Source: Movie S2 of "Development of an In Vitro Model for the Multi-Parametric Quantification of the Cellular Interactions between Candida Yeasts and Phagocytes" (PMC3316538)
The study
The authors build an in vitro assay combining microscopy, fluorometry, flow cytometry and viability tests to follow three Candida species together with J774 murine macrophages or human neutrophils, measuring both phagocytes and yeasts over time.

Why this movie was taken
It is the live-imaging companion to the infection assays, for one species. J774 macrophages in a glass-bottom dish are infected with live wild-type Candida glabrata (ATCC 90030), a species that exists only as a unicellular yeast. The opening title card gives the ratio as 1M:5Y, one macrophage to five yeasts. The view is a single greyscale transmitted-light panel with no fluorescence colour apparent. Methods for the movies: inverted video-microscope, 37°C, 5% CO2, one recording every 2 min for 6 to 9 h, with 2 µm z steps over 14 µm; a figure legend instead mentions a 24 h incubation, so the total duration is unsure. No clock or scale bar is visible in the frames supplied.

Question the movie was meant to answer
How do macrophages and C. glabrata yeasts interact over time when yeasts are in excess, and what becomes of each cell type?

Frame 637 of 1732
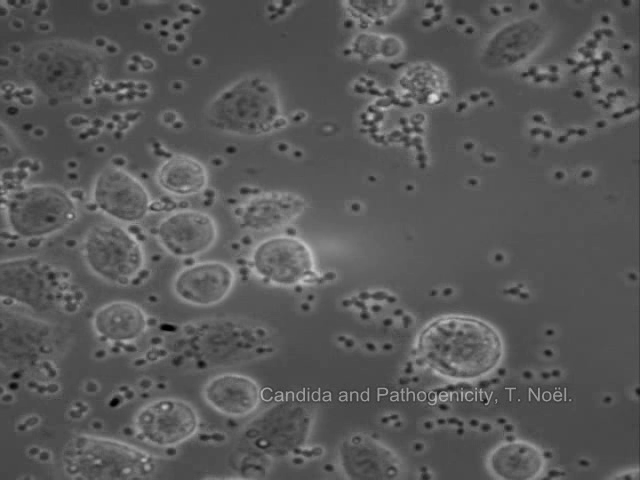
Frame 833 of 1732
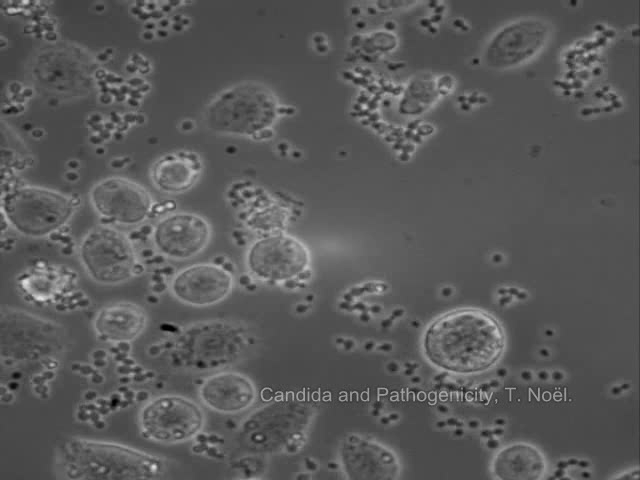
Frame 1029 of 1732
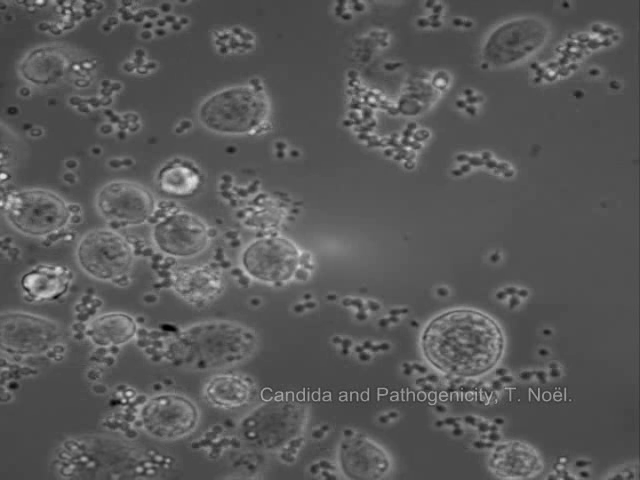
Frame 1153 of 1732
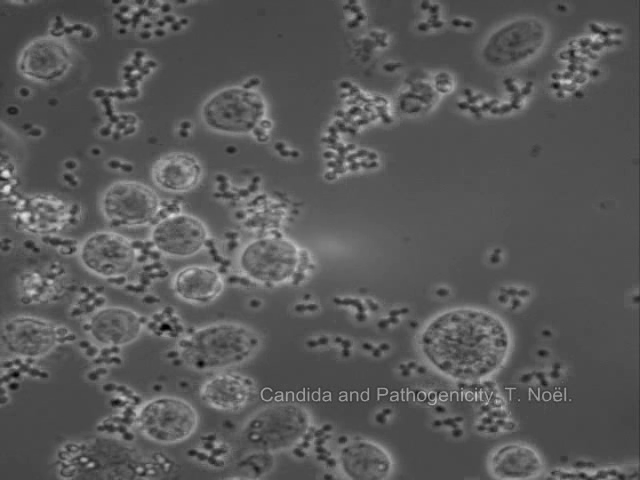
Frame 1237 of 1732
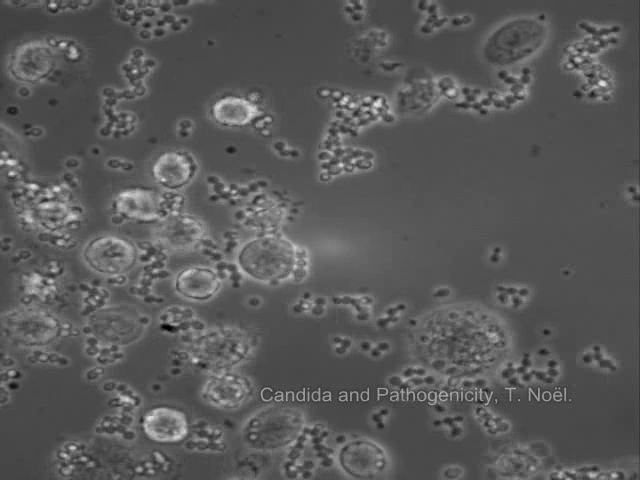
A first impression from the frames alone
A refractile body crosses a living macrophage to its margin and is then gone, a candidate for non-lytic expulsion or surface transport of a yeast. Seen: a compact bright body lies inside this macrophage's outline at 790, near its centre at 833-889, and at the margin facing the large smooth macrophage at 939-988. At 1029-1037 it is no longer distinct inside, and a yeast-sized body lies just outside that margin. The macrophage keeps its rim throughout. Established: some phagocytes expel live fungi without lysing (vomocytosis). Inference: the body could be a yeast or vacuole carried outward and expelled, or a yeast on top of the cell moved by cortical flow. Bright yeasts in the nearby crevice at the same time suggest that brightness may mark height, so the dorsal-surface reading is strong. The notes do not mention this track.

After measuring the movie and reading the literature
A yeast probably rode over a macrophage, unexpelled
In one macrophage, a bright yeast-sized body crossed the cell and was followed at the far edge by an attached yeast; it more likely rode over the surface than was swallowed and spat out, but the movie cannot prove which.

The decisive tests cannot be run. Without z-planes, a membrane label or a label for outside yeasts, nobody can tell from this movie whether the body was inside the macrophage or on top of it. One test that could be run weakened my first reading: at the left rim, 4 of 33 tracked positions are no brighter than ordinary rim halo. The start outside the cell rests on one recording, 763, and at 739 a bright body was already inside the outline.

What is seen is one event in one macrophage. A compact bright body crosses a rounded, intact cell in about an hour, frames 739-1003, and exceeds the halo control in 29 of 33 recordings. An unseeded linker recovers 763-994. The body then follows the right rim. One recording after its last bright appearance, a grey yeast-sized body sits about four pixels away, turns dark by 1045 and stays attached. The nearest other outside object of clear yeast-like contrast was 17 pixels away and did not move in. But a weak dark spot already lay beside the bright body in the three recordings before, so a second faint yeast is possible.

Brightness may mark height. During a focus jump, dish yeasts went from 5% to 79% bright (57 positions), and yeasts outside a neighbouring macrophage are bright too. The direction of that jump is unknown. A dark inclusion in the same macrophage hardly moved, so the cell did not simply roll.

I favour an adherent yeast carried over the surface, at about 60%. An internal granule that fades beside a margin yeast is about 17%, and uptake followed by non-lytic release about 15%. The paper's own assay puts 88% of C. glabrata biomass inside macrophages at 5 h and this ratio, which counts somewhat against an outside yeast. The cause of the movement is untested.

No second crossing was found, and neither other movie supplied one; S3 is a poor test because the detector is unspecific there.

The passages and figures I read do not report the event; the pictures in Fig S6 would not render. Surface carriage of bound particles is known in fibroblasts, and non-lytic expulsion in other Candida species. What is left is a single unlabelled example, useful mainly as a warning that one focal plane can mimic expulsion.

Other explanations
1) Engulfed, then expelled without lysis at the right margin, about 15%. For: inside the outline at 739 and 796-904; host and yeast intact afterwards; high internalised fraction in the paper. Against: no cup, vacuole or opening seen; its brightness is unlike the dark inclusion. Needs a membrane or outside label: not available.
2) Internal refractile vacuole or granule that fades while a second, faint yeast already at the margin comes into focus, about 17%. For: the body is inside at 739; weak dark spot beside it at 985-1003; refractile granules seen in S1. Against: the body lies at radius 1.04-1.14 from 961 to 1003; the change is within one recording and about 4 px.
3) Yeast passing under the cell, about 5%. Against: dish-plane yeasts are dark in normal focus.
4) Tracking or compression error, about 3%. For: the search was seeded. Against: the unseeded linker recovers 763-994.

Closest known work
Nearest for the favoured reading: PMC5299216 (passages opened). A small object bound near a cell's edge is carried on the surface towards the nucleus at the speed of actin flow (bead 46, RFP-actin 51 nm/s, fibroblasts). Left as new: at most one unlabelled example with a yeast on a J774 macrophage, crossing to the opposite margin, driving force untested.
Nearest for expulsion: PMC3430864 (opened), C. albicans from J774.1, under 1%, labelled, prior uptake shown. PMC4238376 (passages): infrequent exocytosis of C. parapsilosis from J774.2. Left as new: C. glabrata, but uptake is not shown here.
PMC12977481 (passages): C. glabrata escapes slowly by bursting; non-lytic exit cited for Cryptococcus.
PMC10019626 (passages): vomocytosis scored after washing away outside yeasts and confirmed by confocal.
PMC3305454 (passages): C. albicans attached to the macrophage surface is a stage before engulfment.
PMC5964189 (passages): no relevant hit.

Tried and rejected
Rejected: my earlier claim that the body lay outside the left rim throughout 748-781; 4 of those recordings are no brighter than rim halo.
Tried as an internal-yeast contrast control: at a fixed threshold of 5 within 15 px of the centre, 9 of 14 recordings (796-904) contain the body as a bright object and 1 of 14 contains a dark object, so too few dark inclusions passed to serve as a control.
Automatic margin tracking mis-locked at 1012-1018 and rim fits after 1060 were discarded; a margin search replaced them.
Linker in S2, S1 and S3: no second crossing in the tracks inspected. The start half of a check was cut off after frame 772 and was replaced by a check.
Searches in checks gave no direct match.

